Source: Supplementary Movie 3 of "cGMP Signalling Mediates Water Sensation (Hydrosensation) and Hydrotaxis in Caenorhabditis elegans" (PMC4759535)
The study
The authors use behavioural tests, mutants, optogenetics and calcium imaging to ask whether and how adult Caenorhabditis elegans senses the water content of the agar it crawls on.

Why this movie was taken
It is one of four example films of the drop tests on single worms. This one is a dry-drop test with phosphate-buffered saline (PBS, 285 mOsM) on an adult wild-type worm (label N2). A glass micropipette puts a drop of a few hundred nanolitres on the agar in front of a worm crawling forward; the drop soaks in before the worm's nose reaches the spot. The other films use pure water, or a drop that has not been absorbed. A yellow circle drawn on the film marks the area that received the drop. Single panel, greyscale, stereomicroscope, no fluorescent marker. In this assay behaviour is scored within 4 s. Frame interval, playback speed and scale are not given; many frames are repeats. Whether the plate is plain agar or NGM is not stated for this film.

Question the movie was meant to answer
What, if anything, does the worm do when its nose reaches the spot where PBS was absorbed?

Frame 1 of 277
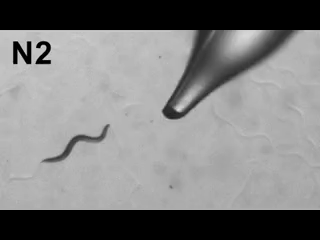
An adult wild-type worm is poised for a test of its nose, where ciliated sensory endings sample the ground ahead. From other work, forward crawling comes from dorsal and ventral body-wall muscles contracting in alternation, driven by B-type motor neurons under command interneurons such as AVB. Aversive input, for example from the amphid neuron ASH, can shift control to AVA and the A-type motor neurons, so the worm backs up and often turns. A thin water film presses the worm onto the agar, and its undulating body carves shallow grooves.

Here the worm holds about one and a half shallow bends, a normal crawling posture, with no tight coil or omega turn. A faint groove lies behind the tapered tail, so the head is probably the end nearer the pipette, consistent with forward crawling, though one frame cannot show movement. Older winding grooves beyond the pipette show that worms have already crossed this agar.

The pipette tip waits ahead of the head; no wet patch or marking circle is visible, so this is the baseline. PBS adds water together with solutes. A response could therefore reflect wetness, salts, osmolarity or altered surface, while uninterrupted crawling would suggest that wetting alone does not trigger avoidance.

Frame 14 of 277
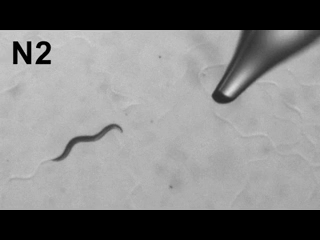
The worm is crawling forward, confirming that the end nearer the pipette is the head. As the nose advances, the tail slips up its own track and leaves a fresh winding groove, for a gain of roughly a seventh of a body length. The bends stay almost fixed on the agar while the body slides through them, so the worm is gaining good purchase with little slip.

The head first straightens, then curls to the opposite side, starting the next half-wave. Head and neck muscles on one side are probably relaxing as the other side contracts. In other work, B-type motor neurons sense bending of the segment ahead and so pass such a bend tailward.

This head swing looks like the ordinary crawling rhythm rather than avoidance: the body keeps advancing, and the nose is still short of the pipette, which has drawn farther away. No drop or marked patch is visible yet, so this remains baseline locomotion, probably under AVB-dominated forward drive.

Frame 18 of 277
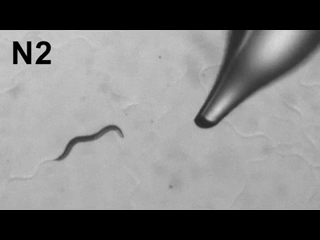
The worm keeps crawling forward, and the bend its head began is now becoming a bend of the neck. The nose has pushed a little farther along its curved path and the tail has slipped a similar short distance up its groove, while the crest behind the head stays almost fixed on the agar. The hook at the nose has lengthened rather than tightened, as expected if muscle contraction on the inner side is spreading tailward while the body feeds through the bend.

The pipette has swung to within about a body length of the nose, yet the worm neither pauses nor reverses. Any vibration, air movement or shading it causes is therefore not evoking a visible escape response. That makes this a useful control for a later reaction at the spot. No drop or wetted patch is visible on the agar, so the nose has not yet met PBS and this is still baseline crawling.

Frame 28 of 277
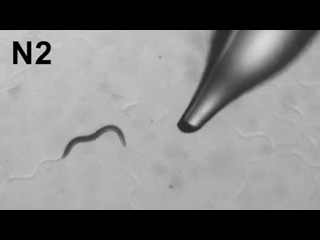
The worm is still crawling forward, and its current half-wave now takes in the head and neck. The nose and tail have each advanced by about a tenth of a body length, while the crest behind the neck has barely moved on the agar. The tail keeps to its own groove, so thrust is still being turned into progress with little slip.

The head now points almost across the line of travel, making this bend deeper than the shallow ones behind it. Muscle on its inner side is probably still shortening as the bend passes back along the body. This could be the extreme of a normal head swing or a slight steering bias; the next counter-swing should help distinguish them.

The pipette has come within roughly two-thirds of a body length of the nose. The head is angled away from it, but the worm does not back up, and no drop is visible on the agar, so this deep bend cannot yet be read as a response to PBS.

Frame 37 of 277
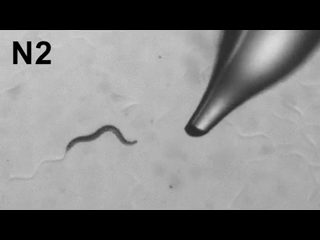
The worm swings its head back the other way, so the crawling rhythm continues, but its body has also begun to follow the deep bend into a new heading. The body axis has turned by about 20 degrees toward that bend since the head first dipped, most of it since the head was at its deepest. The deep swing therefore both completed an ordinary half-wave and steered the animal. The nose first angles outward, then levels, and finally tips up toward the opposite side, while the earlier crest stays nearly fixed on the agar behind the neck and is now a mid-anterior bend. Muscle on the side that had been stretched is probably contracting at the head while the previous contraction persists farther back, which gives the new S-shape.

Forward drive is uninterrupted: the tail has slipped up its groove by about a tenth of a body length. Gradual turning without a reversal is a normal part of forward crawling in other work (PMC4653917). Here it comes before any PBS is visible, so it is probably spontaneous, though the pipette's approach cannot be ruled out. The nose is still sampling untreated ground and the baseline holds.

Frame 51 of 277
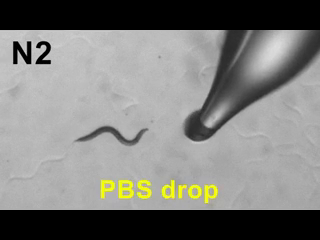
The worm keeps crawling forward as PBS emerges ahead of it, so releasing the drop provokes no visible escape response. Liquid first bulges from the pipette tip partway through the interval and then swells, while the tail advances by about a seventh of a body length. The crest and the trough behind the neck stay nearly fixed on the agar as the body slides through them. The head completes its counter-swing, and the nose then begins to level forward, so muscle on the opposite side of the head is probably starting to contract for the next half-wave.

The nose is still nearly half a body length from the liquid, so its cilia have not touched PBS. Other work shows that C. elegans can sense humidity gradients, but any vapour or mechanical cue here does not visibly interrupt forward drive. The drop is still a bead at the tip, perhaps already touching the agar; it must soak in before the nose arrives for this to be a dry-drop test.

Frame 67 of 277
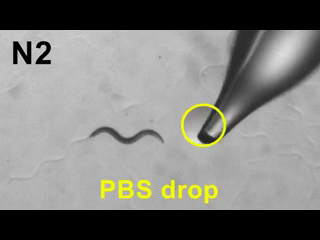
The worm keeps its forward drive as PBS is transferred to the agar in front of it. The bead stays on the pipette through most of the interval while a bright edge develops beside it, probably a meniscus as it wets the gel. By the end the bead has left the tip, and the circle marks the spot. Shading inside the circle suggests a curved liquid surface, so the drop has probably not fully soaked in.

The worm's tail advances about a sixth of a body length along its groove, and the two older bends stay nearly fixed on the agar. Its nose levels and then dips to the other side, leaving a new crest behind the head, as expected if the opposite head muscles took over for the next half-wave.

This dip carries the nose off the direct line to the spot, but it fits the ongoing rhythm. The nose is still about a quarter of a body length from the circle, so its cilia have not yet sampled the treated agar.

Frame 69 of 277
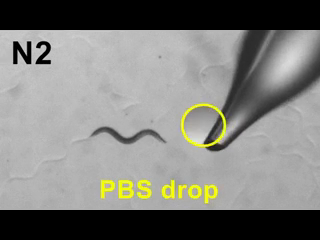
The worm simply keeps crawling: nose and tail each advance by only a few hundredths of a body length, and the bends behind the neck stay almost fixed on the agar. Its dipped nose now angles a little more forward, so the muscles that drove this swing may be starting to relax, though the change is small.

As the pipette slides aside, it uncovers more of the treated spot. The smooth dark-to-light shading across the circle supports the earlier reading that PBS still stands as a curved drop, held by surface tension while water and salts enter the gel. The spot is therefore not yet a dry-drop stimulus.

The nose remains roughly a fifth of a body length from the circle. The pipette's withdrawal provokes no visible pause or reversal, so forward drive, probably still AVB-dominated, persists, and PBS contact remains untested.

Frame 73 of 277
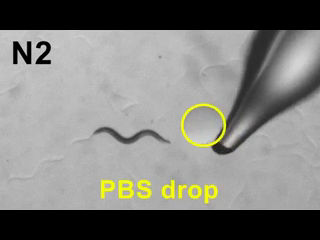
The worm is starting to reverse its head swing while the PBS soaks into the agar ahead. Its nose, angled outward before, now levels along the line of travel, leaving a slight upward curve at the tip. Contraction on the outer side of the dip is probably giving way to the opposite head muscles, which is the ordinary rhythm rather than a turn. Nose and tail each gain about a twentieth of a body length, and the older bends stay fixed on the agar, so forward drive is unbroken.

The dark-to-light shading across the spot is weaker and more even, which suggests that the drop is flattening as the gel takes up water and salts. The departing pipette may also have altered the lighting, so absorption is probably under way but not shown to be complete.

The nose is still just under a fifth of a body length from the circle, so its cilia have yet to meet the treated agar.

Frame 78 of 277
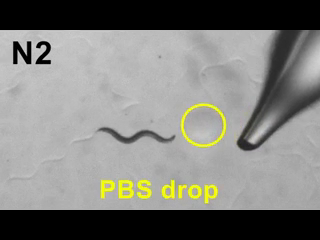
The worm completes its head swing and now curls its nose toward the side where the PBS was placed, starting a new half-wave. The nose first levels, then tips up, leaving a fresh trough just behind the head while the older crest and trough stay nearly fixed on the agar. Head muscles on the newly concave side are probably contracting. Because earlier swings had the same form, this is better read as the crawling rhythm bringing the nose toward the spot than as attraction to it. The tail slips up its groove by about a twentieth of a body length, so forward drive continues.

The drop's shading fades to a little over a third of its strength when the pipette first uncovered it, but one side of the spot is still darker and the other brighter than the surrounding agar. The gel is therefore probably taking up the PBS, and a shallow curved layer of liquid still stands there, although the withdrawing pipette may also have changed the lighting. This is not yet a dry-drop stimulus.

The nose is about a tenth of a body length from the circle, so contact is near but has not happened, and there is no pause or reversal beforehand.

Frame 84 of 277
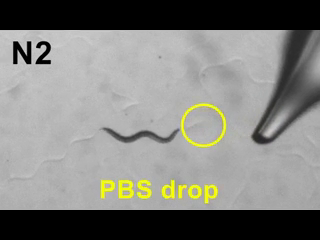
The worm brings its nose to the margin of the treated spot just as the PBS appears to finish soaking in. The remaining curved layer shrinks to a small dark mark, probably the last of the liquid, and then gives way to a short faint line. No such line lay there before the drop was placed, and it sits where the pipette tip released the liquid, so it is probably a shallow dent made by the pipette and uncovered as the liquid sank. Little free liquid seems to remain, so the stimulus is now close to a true dry drop, although a thin film cannot be excluded.

The worm's head bend lengthens toward the spot as the trough behind it deepens, probably because muscles on the concave side keep shortening while contraction spreads into the neck. The tail gains roughly a fifteenth of a body length and the older bends stay nearly fixed on the agar, so forward drive continues.

The nose is almost touching the circle. Its cilia may be meeting the edge of the PBS-wetted gel, since solutes can spread beyond the drawn line, but no pause or reversal is visible yet.

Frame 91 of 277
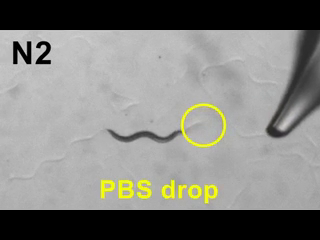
The worm has brought its nose onto the edge of the PBS-treated agar and keeps crawling forward, so this first contact has not triggered a visible pause or reversal. The tail slips steadily up its groove by about a fifteenth of a body length, while the bends behind the neck stay nearly fixed on the agar. That is about a fifth slower than just before but matches the pace at the start of the film, so it lies within this worm's own range. The nose, tilted up before, levels forward, forming a new crest at the head. Opposing head muscles are probably taking over for the next half-wave; the timing and shape match earlier swings on untreated ground, so this need not be a response to PBS.

Inside the spot the short mark persists and the drop's shading is almost gone, which supports absorption. Amphid cilia at the nose tip are probably now sampling gel with added water and salts, though the drawn line hides the exact tip. Contact is brief and at the margin only, so a delayed response remains possible within the 4 s scoring window.

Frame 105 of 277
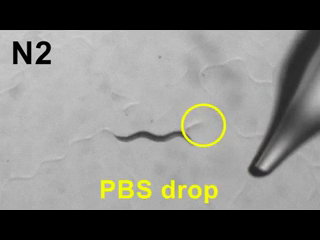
The worm pushes its nose inside the treated spot and still moves forward, so contact with PBS-soaked agar has not triggered a reversal or an omega turn. The head crosses the margin, then bends to the opposite side, leaving its nose just within the near edge of the circle and a new crest at the neck. Muscles on the newly concave side are probably contracting for the next half-wave; this resembles earlier swings on untreated ground, so it need not be steering away from PBS.

The tail gains about a ninth of a body length, roughly a quarter less per frame than in the approach to the spot, and the body bends look a little shallower. This could be mild slowing on PBS, altered traction on wetter gel, or normal variation, since the worm crawled nearly as slowly when the film began, and the tail never moves backward. Forward drive therefore still prevails while the amphid cilia are probably sampling treated gel. The pipette swings back to about a body length from the nose, ahead and to one side, adding a possible mechanical cue, again without a visible escape.

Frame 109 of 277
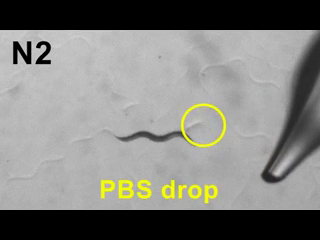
The worm keeps crawling forward with its nose on the PBS-treated agar, so continued contact still produces no reversal or omega turn. The tail slips up its groove by only about one-thirtieth of a body length, and the nose creeps a similarly small distance along the near margin, just inside the circle. The bends behind the neck stay nearly fixed on the agar, showing that the body still grips the gel rather than sliding or being lifted by free liquid.

The head keeps its outward dip, with contraction on the concave side probably passing into the neck as in earlier half-waves. Per frame the advance matches the previous interval, so the worm has not slowed further, but it remains about a quarter or more below the pace of its approach; the step is too small to say more. The pipette withdraws without a visible reaction. Forward drive, probably AVB-dominated, therefore persists while the amphid cilia are probably sampling the edge of the treated gel; its centre remains untested.

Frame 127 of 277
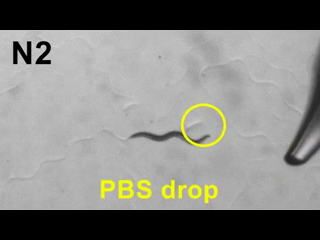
The worm drives its head deeper into the PBS-treated area without reversing or making an omega turn, now the clearest evidence in this film that the absorbed PBS is not evoking avoidance. Its nose first runs along the near margin, then levels and curls inward, ending about halfway between the margin and the centre. Opposing head muscles have probably taken over for the next half-wave, as in swings on untreated ground, so the inward curl need not mean attraction.

The tail slips steadily up its groove by about a sixth of a body length, while the bends behind the neck stay nearly fixed on the agar. Per frame this is slightly faster than at first entry, equal to the pace at the start of the film and about a fifth below the approach to the spot. That argues against progressive slowing so far; a mild effect of PBS or altered traction remains possible.

The amphid cilia are now probably sampling treated gel well inside the line, so the earlier lack of response is unlikely to reflect marginal contact alone. Added water here does not visibly override forward drive, though its solutes could offset any effect of wetting.

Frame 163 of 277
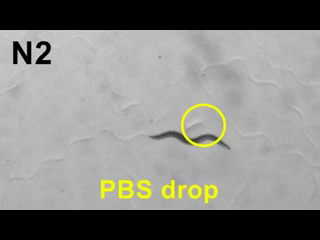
The worm crawls through the edge of the PBS-treated area and brings its nose out the other side, without reversing or making an omega turn. The nose straightens out of its inward curl, swings to the opposite side and crosses the far margin about midway through the interval, leaving a new crest in the neck on treated gel. This matches swings on untreated ground, so the head's exit is better explained by alternating head muscles than by steering away from PBS.

The tail slips up its groove by about a quarter of a body length without moving back, and the older bends stay nearly fixed on the agar, so traction holds on the wetted gel. This is nevertheless the slowest stretch so far, at just under two-thirds of the pace of the approach and about three-quarters of the pace at the start of the film. Mild slowing on PBS, the mechanics of wetter gel or spontaneous variation could each account for it. Because the pipette leaves early, it is unlikely to be masking or driving behaviour.

Neither entry nor exit therefore interrupts forward drive, although the nose missed the centre and solutes may extend beyond the line. Only comparison with pure water can separate wetting from a drop in osmolarity.

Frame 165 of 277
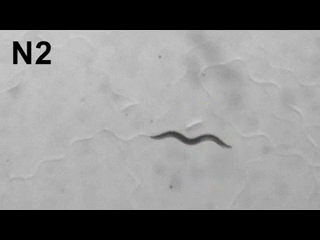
The worm continues forward beyond the PBS-treated spot, still with no reversal or omega turn. The step is tiny: the tail moves up its groove by about one-fiftieth of a body length, and the two body bends stay nearly fixed on the agar. The nose edges ahead and begins to level from its outward dip, so the opposing head muscles are probably starting the next half-wave, as they did before contact.

With the drawn circle now gone, the neck and front of the body can be seen making a smooth, regular bend across the treated gel, with no visible rim of liquid around them. This supports firm contact with absorbed PBS rather than swimming in a free drop, though a thin film could go unseen. The mark inside the spot is short, isolated and sharper than when it first appeared, unlike the long winding worm tracks, which fits a pipette dent now clear of liquid.

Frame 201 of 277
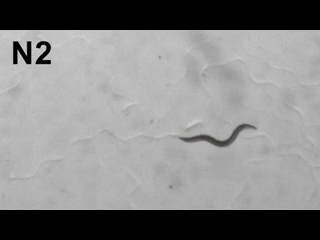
The worm keeps crawling forward beyond the PBS spot, and still no reversal or omega turn follows. Its tail slips steadily up its groove by about a third of a body length. That is about a third faster than while its nose was leaving the treated gel, so the mild slowing there has largely passed and there is no sign of delayed avoidance.

The head makes its deepest bend since entering the spot: the nose levels, curls until it points almost across the line of travel, then turns forward again, leaving a new crest at the head. That uncurling shows the opposing head muscles probably took over on schedule. A similarly deep swing occurred before PBS contact, so this is most likely normal variation, although a slight steering response to leaving the wetted gel or meeting the older groove ahead cannot be excluded.

The crest and trough behind the neck stay nearly fixed on the agar. The hind body now lies on the treated ground, but the tail tip is still just short of the near margin, so its phasmid sensory endings have probably yet to be tested by the PBS inside the line.

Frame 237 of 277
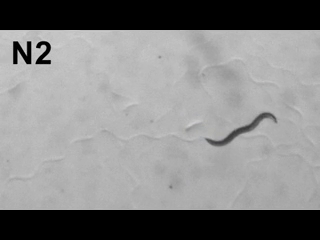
The worm is still driving itself forward, but its path is now bending gently, so this is gradual steering within forward crawling rather than a reversal or omega turn. The tail advances steadily along its groove by about a third of a body length. It enters the treated area partway through the interval and is still inside it at the end, so the phasmid endings, which act as nociceptors in other work (PMC8045692), are probably sampling PBS-wetted gel too, with no visible effect.

The head levels, swings steeply toward the spot's side and then flips over quickly, ending with the nose hooked to the opposite side. This is a second deep swing to the same side, while the crest between the two flattens into a nearly straight stretch of body. Unequal head bending, probably from stronger contraction on one side, has tilted the body axis by roughly 30 degrees.

That repeat makes steering more likely. PBS leaving the sensory field, the older groove or spontaneous curving could each explain it. The worm made an equally large turn to the other side before any PBS was released, which favours spontaneous curving, and the veer toward the spot's side does not suggest avoidance.

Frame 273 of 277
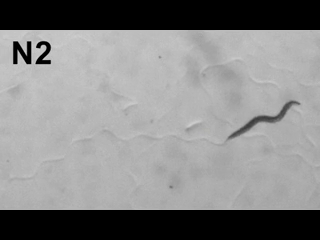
The worm is still crawling forward, and its whole body now appears to be clear of the marked PBS-treated ground, with no reversal or omega turn at any point. Its tail advances steadily by a little over a quarter of a body length, leaving the spot and rounding the last trough, with a continuous groove that runs from untreated gel through the treated edge. That unbroken track supports firm grip on absorbed PBS rather than floating in free liquid.

The head levels from its dip, curls toward the spot's side until it points about 45 degrees off the new heading, holds there while the body feeds forward, then flips over quickly. This third swing to that side is no deeper than the opposite dip before it, so head bending is now about balanced, and the tilted heading is held rather than tightened. The nose reaches another older groove during the swing, so surface texture may contribute to the hold.

For this worm, wetting with PBS did not visibly override forward drive, but one trial cannot show whether it detected the PBS.

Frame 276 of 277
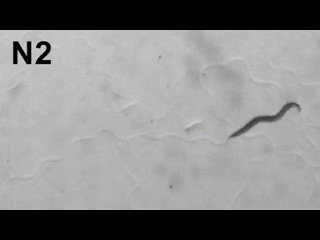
The worm is still crawling forward and now curls its head strongly to the side away from the PBS spot. The nose hooks progressively from its dip until it points almost across the line of travel, while the crest behind it hardly moves. Muscle on the inner side of the head is probably still shortening, as in earlier half-waves. The tail slips about one-fiftieth of a body length up its groove, so forward drive is intact.

This hook closely repeats the one made one undulation earlier, so both sides of the head are taking their turn and there is no fixed bias toward the spot. The nose is curling toward an older groove, which may contribute. The hook involves only the head and follows no reversal, so it does not amount to an omega turn, though the film is too near its end to show it uncurl. Coming well after the nose left the treated gel, it is unlikely to be a response to PBS.

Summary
An adult wild-type worm crawls by passing alternating dorsal and ventral muscle contractions tailward. The bends grip the agar while the body slides through them, and in other work AVB and B-type motor neurons sustain this forward drive (PMC6173582). The worm crawls steadily on untreated agar through frames 1–51, turning gently by about 30 degrees before any PBS is on the agar, with no escape from the approaching pipette. PBS bulges from the tip at about frame 46 and has left it by frame 67. Its curved shading is still evident at 78 and appears largely soaked in by 84, when the nose is almost at the circle. The nose meets the margin around frame 91, lies inside at 105, goes deeper by 127, crosses the far edge roughly midway between 127 and 163, and is outside at 163. Head swings continue and the tail never moves backward. Pace falls by about a quarter at entry and by just over a third at exit relative to the approach (frames 37–84), then partly recovers. The heading bends gently toward the spot's side by 237 and then holds. The tail crosses the spot in about frames 212–249, and the worm is still crawling forward at 276.

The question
When its nose reaches the absorbed PBS, this worm keeps crawling forward. Frames 84–163 show approach, entry and exit with no reversal, omega turn or full pause, and frames 165–276 show no delayed avoidance. The authors' companion dry-drop film with pure water shows what a response looks like: that worm's nose barely entered the marked area, stopped, and withdrew within about 20 frames, after which the animal backed up. Marginal contact was thus enough there, so missing the centre here is unlikely to explain the lack of reversal. The contrast suggests that wetting alone is not sufficient and that low osmolarity or missing solutes matter, but these are single worms, and the PBS worm may have detected the fluid without reversing. The 4 s window cannot be checked directly. The film contains more than four head-swing cycles after contact, and with ordinary crawling near 0.5 Hz (PMC2430527) the window has probably passed.

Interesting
First, this worm slows mildly on PBS. The tail advances at 0.59 pixels per frame in frames 127–163, against 0.93 in 37–84 and 0.76 in 1–37, and returns to 0.81 in 165–201. It could be weak sensory modulation, the mechanics of wetter gel or spontaneous variation. Confidence in the dip is moderate, since frames repeat unevenly, and low in its cause. Measure speed in many worms with PBS, sham dents and gels of known stiffness.

Second, the heading tilts by about 30 degrees toward the spot's side (frames 189–237). Weak salt- or moisture-guided steering, older grooves or spontaneous curving could explain it, but an equally large opposite turn occurred before the drop (frames 14–51), which favours spontaneous curving. Confidence in the tilt is high, in a PBS cause low. Track many worms on fresh agar after PBS, osmolarity-matched sorbitol or sham drops.

Third, neither the nearby pipette nor the swelling drop evokes a visible escape (frames 18–78). Humidity or vibration may be too weak, or detected without driving escape; in other work worms migrate along shallow humidity gradients using FLP and AFD neurons (PMC6499529). Confidence in the lack of escape is high, in the explanation low. Compare empty and filled pipettes while imaging those neurons.

